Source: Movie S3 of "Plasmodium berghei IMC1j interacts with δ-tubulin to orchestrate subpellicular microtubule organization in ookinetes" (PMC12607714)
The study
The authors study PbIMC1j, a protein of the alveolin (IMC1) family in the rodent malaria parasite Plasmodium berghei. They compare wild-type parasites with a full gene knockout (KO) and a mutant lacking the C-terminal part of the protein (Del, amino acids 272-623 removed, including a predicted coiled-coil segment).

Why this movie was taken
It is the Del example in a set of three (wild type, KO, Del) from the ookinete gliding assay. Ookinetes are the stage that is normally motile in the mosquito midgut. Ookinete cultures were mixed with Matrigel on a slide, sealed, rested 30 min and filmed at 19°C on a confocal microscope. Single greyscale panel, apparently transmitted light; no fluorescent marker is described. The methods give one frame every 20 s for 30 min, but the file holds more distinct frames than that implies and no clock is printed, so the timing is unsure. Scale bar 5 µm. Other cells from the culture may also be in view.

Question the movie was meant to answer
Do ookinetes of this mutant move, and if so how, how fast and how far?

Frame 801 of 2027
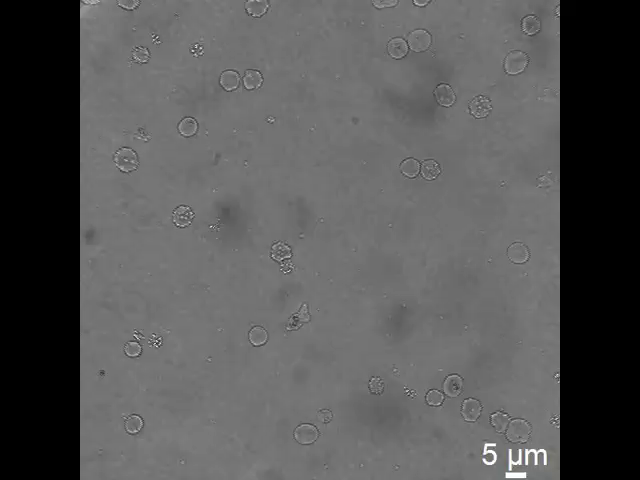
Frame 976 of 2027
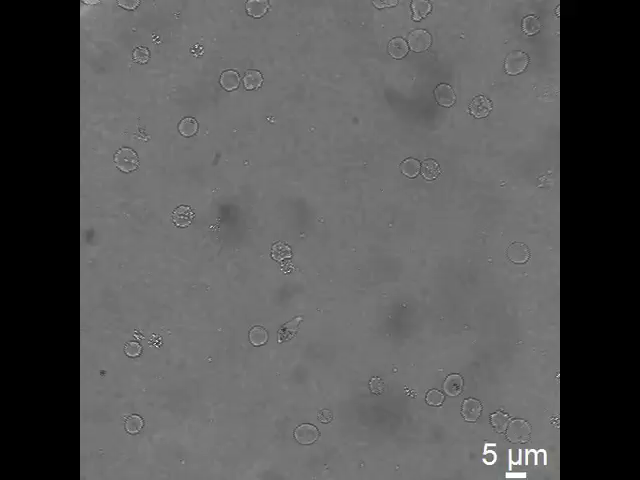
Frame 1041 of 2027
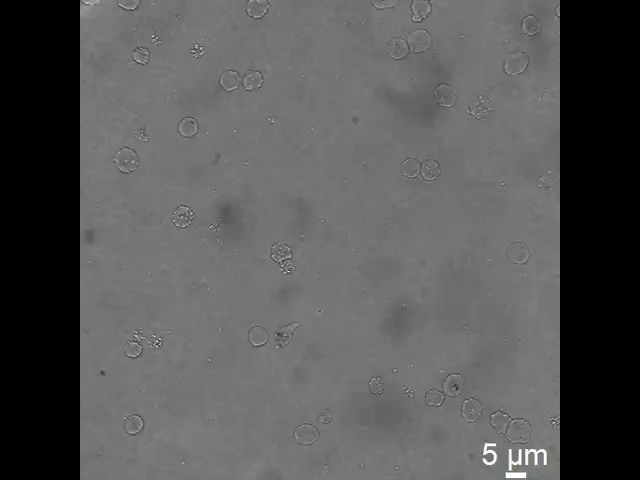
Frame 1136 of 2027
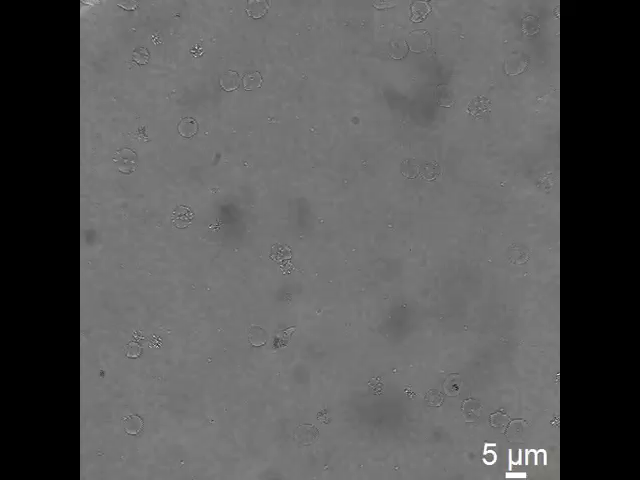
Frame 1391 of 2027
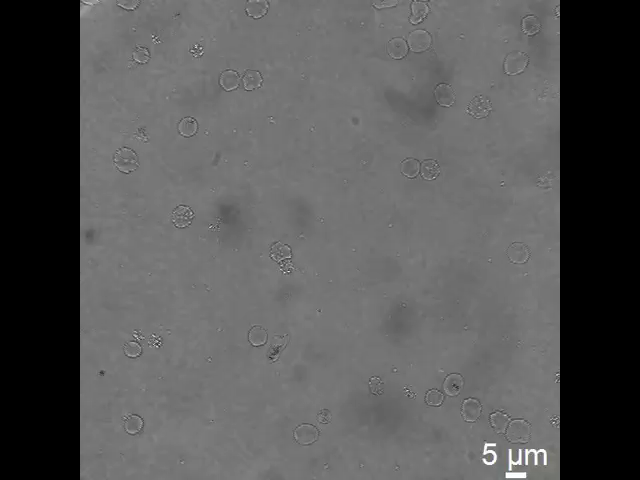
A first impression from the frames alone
The mutant ookinete forms a transient waist as it leaves slow phases, with a rear bump that stays almost fixed in the gel while both ends advance. Seen: at about frames 695-811 a narrow pigment-filled lobe forms ahead of a wider clear rear, with a notch between them; the bump behind the notch moves no more than about 0.5 µm while front and tail each advance more than 1 µm. The notch is gone by 868. Similar front-lobe and broad-rear shapes return at about 1389-1447 and 1968-2026, each time near the end of a slow phase. Known: alveolins give the ookinete pellicle its shape and stiffness, and constrictions in moving IMC1h knockouts have been read as lost rigidity (PMC3402405). Inference: the cell may thread through a gel pore and deform because its shell is compliant, or it may push forward from a gripping ring that stays fixed to the matrix. A rigid bent cell rolling about its axis is the main alternative, since one focal plane cannot show depth.

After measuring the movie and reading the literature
Malaria ookinete passes through a stationary waist
One slow mutant malaria ookinete moved its contents through a shallow waist that stayed at one place in the gel, but the normal parasite also showed stationary narrowings, so the waist cannot be blamed on the mutation.

First, what went against the finding. It would be refuted as a mutant trait if normal ookinetes made equally deep waists. A measure of body width along the midline, with fixed debris removed, gave 0.03-0.22 µm of waist in the Del cell, up to 0.10 µm in KO, and 0.2-0.7 µm at two gel-stationary places in WT (4 of 4 frames each). WT bends may inflate its values, and there is one cell per genotype. Still, nothing here shows that the mutation causes the waist.

What is seen is real. In the Del cell, one event was measured (1 of 1 measured; a second is by eye). After a slow phase, a narrow clear finger grows from the front, pigment enters it, the front swells and the rear bump empties. The lower notch stays within about 0.6 µm over 681-841, and an opposed upper notch within about 0.2 µm in most frames from 777, while front and tail advance 3.5 and 2.6 µm. Across the fixed plane, area ahead grows from 5.9 to 20.4 µm² and area behind falls from 22.1 to 8.8 µm²; pigment ahead goes from 5% to 100%. A neighbouring red cell stays still. The bump moves slightly more than the reader stated; the notch is the anchor.

A rigid helical cell following its own track could hold bends in place, as WT may be doing. It would less easily widen its front as pigment fills it and lose a bump. I favour real deformation at about 0.78. Proof needs 3D outlines, which do not exist here. Gripping ring or gel pore cannot be told apart without markers in the gel.

Two of three slow phases end within the movie, both followed by a waist, one only by eye; the third ends with a finger and no passage. KO has a shallow neck that stays put while its tip advances about 1 µm.

The source text, Figs 3-5 and Fig S5 give slow gliding, bulb-like shapes, osmotic weakness and altered microtubules, but no waist during gliding. Constrictions in moving IMC1h-KO ookinetes were already reported in the same assay, and gel-stationary constrictions are normal in Toxoplasma, with older ookinete reports cited. What is left is one measured example in a new mutant. The useful test is waist depth and dwell time in many WT, KO and Del cells in 3D, with beads in the gel.

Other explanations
1) Rigid bent or helical body turning along its own track, about 0.2. For: WT narrowings sit at bends and stay fixed in the gel; one focal plane; shallow Del midline depth. Against: opposed notches, widening front lobe, vanishing bump. Test needed: 3D outline; cannot be run.
2) Passive squeezing through a gel pore. For: follows two slow phases, thin probing finger. Against: Toxoplasma pulls matrix inward at such rings. Not separable here.
3) Active attachment ring as in Toxoplasma. Needs beads; not testable.
4) Ordinary ookinete behaviour unrelated to the mutation. For: WT narrowing here and older reports of constricting ookinetes cited in checks. This is the safest reading of the genotype question.
5) Drift, focus or compression, below 0.03: red cell steady, outline sharp.
6) Contact with the nearby red cell: possible for about 1400-1450 only.

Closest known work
NEAREST: PMC3402405 (passages read): P. berghei IMC1h-KO ookinetes in Matrigel show 'drastic shape changes and constrictions', read as lost rigidity; says ookinetes and sporozoites are known to constrict as they migrate. Same species, stage, assay and protein family; differs in the gene, and the passages read do not measure whether the waist is fixed in the gel.
PMC9839348 (passages read): normal Toxoplasma makes constrictions stationary in the matrix (99 of 99 parasites made at least one per body length) with inward force; cites stationary annular constrictions in Plasmodium ookinetes (Freyvogel 1966; Vlachou 2004; Zieler and Dvorak 2000; originals not opened). Differs in species.
PMC3912903: slow, misshapen G2-KO ookinetes; no constriction passage returned. PMC4286792: searched, no match. PMC9719560: gliding defect; no constriction in the passages returned.
LEFT AS NEW: one measured passage, in one Del ookinete, of area and pigment across a gel-fixed plane, in an IMC1j mutant.

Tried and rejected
The added three-genotype midline measure went against a mutant-specific waist; in Del it is also confused by the side tail and bump. WT outlines at 97-129 and 209-241 break or pinch artificially and are not counted. Del masks for 1389-1521 lost the rear. Earlier outlines failed or merged debris (and WT). KO widths in a check are about half the true value (sampling-grid error); corrected KO inscribed widths in a check are about 2-2.6 µm in the neck region and 3.6-3.9 µm maximum. Del masks at 785-793 and some of 857-873 contain errors. No matrix displacement test: too few particles near the waist.

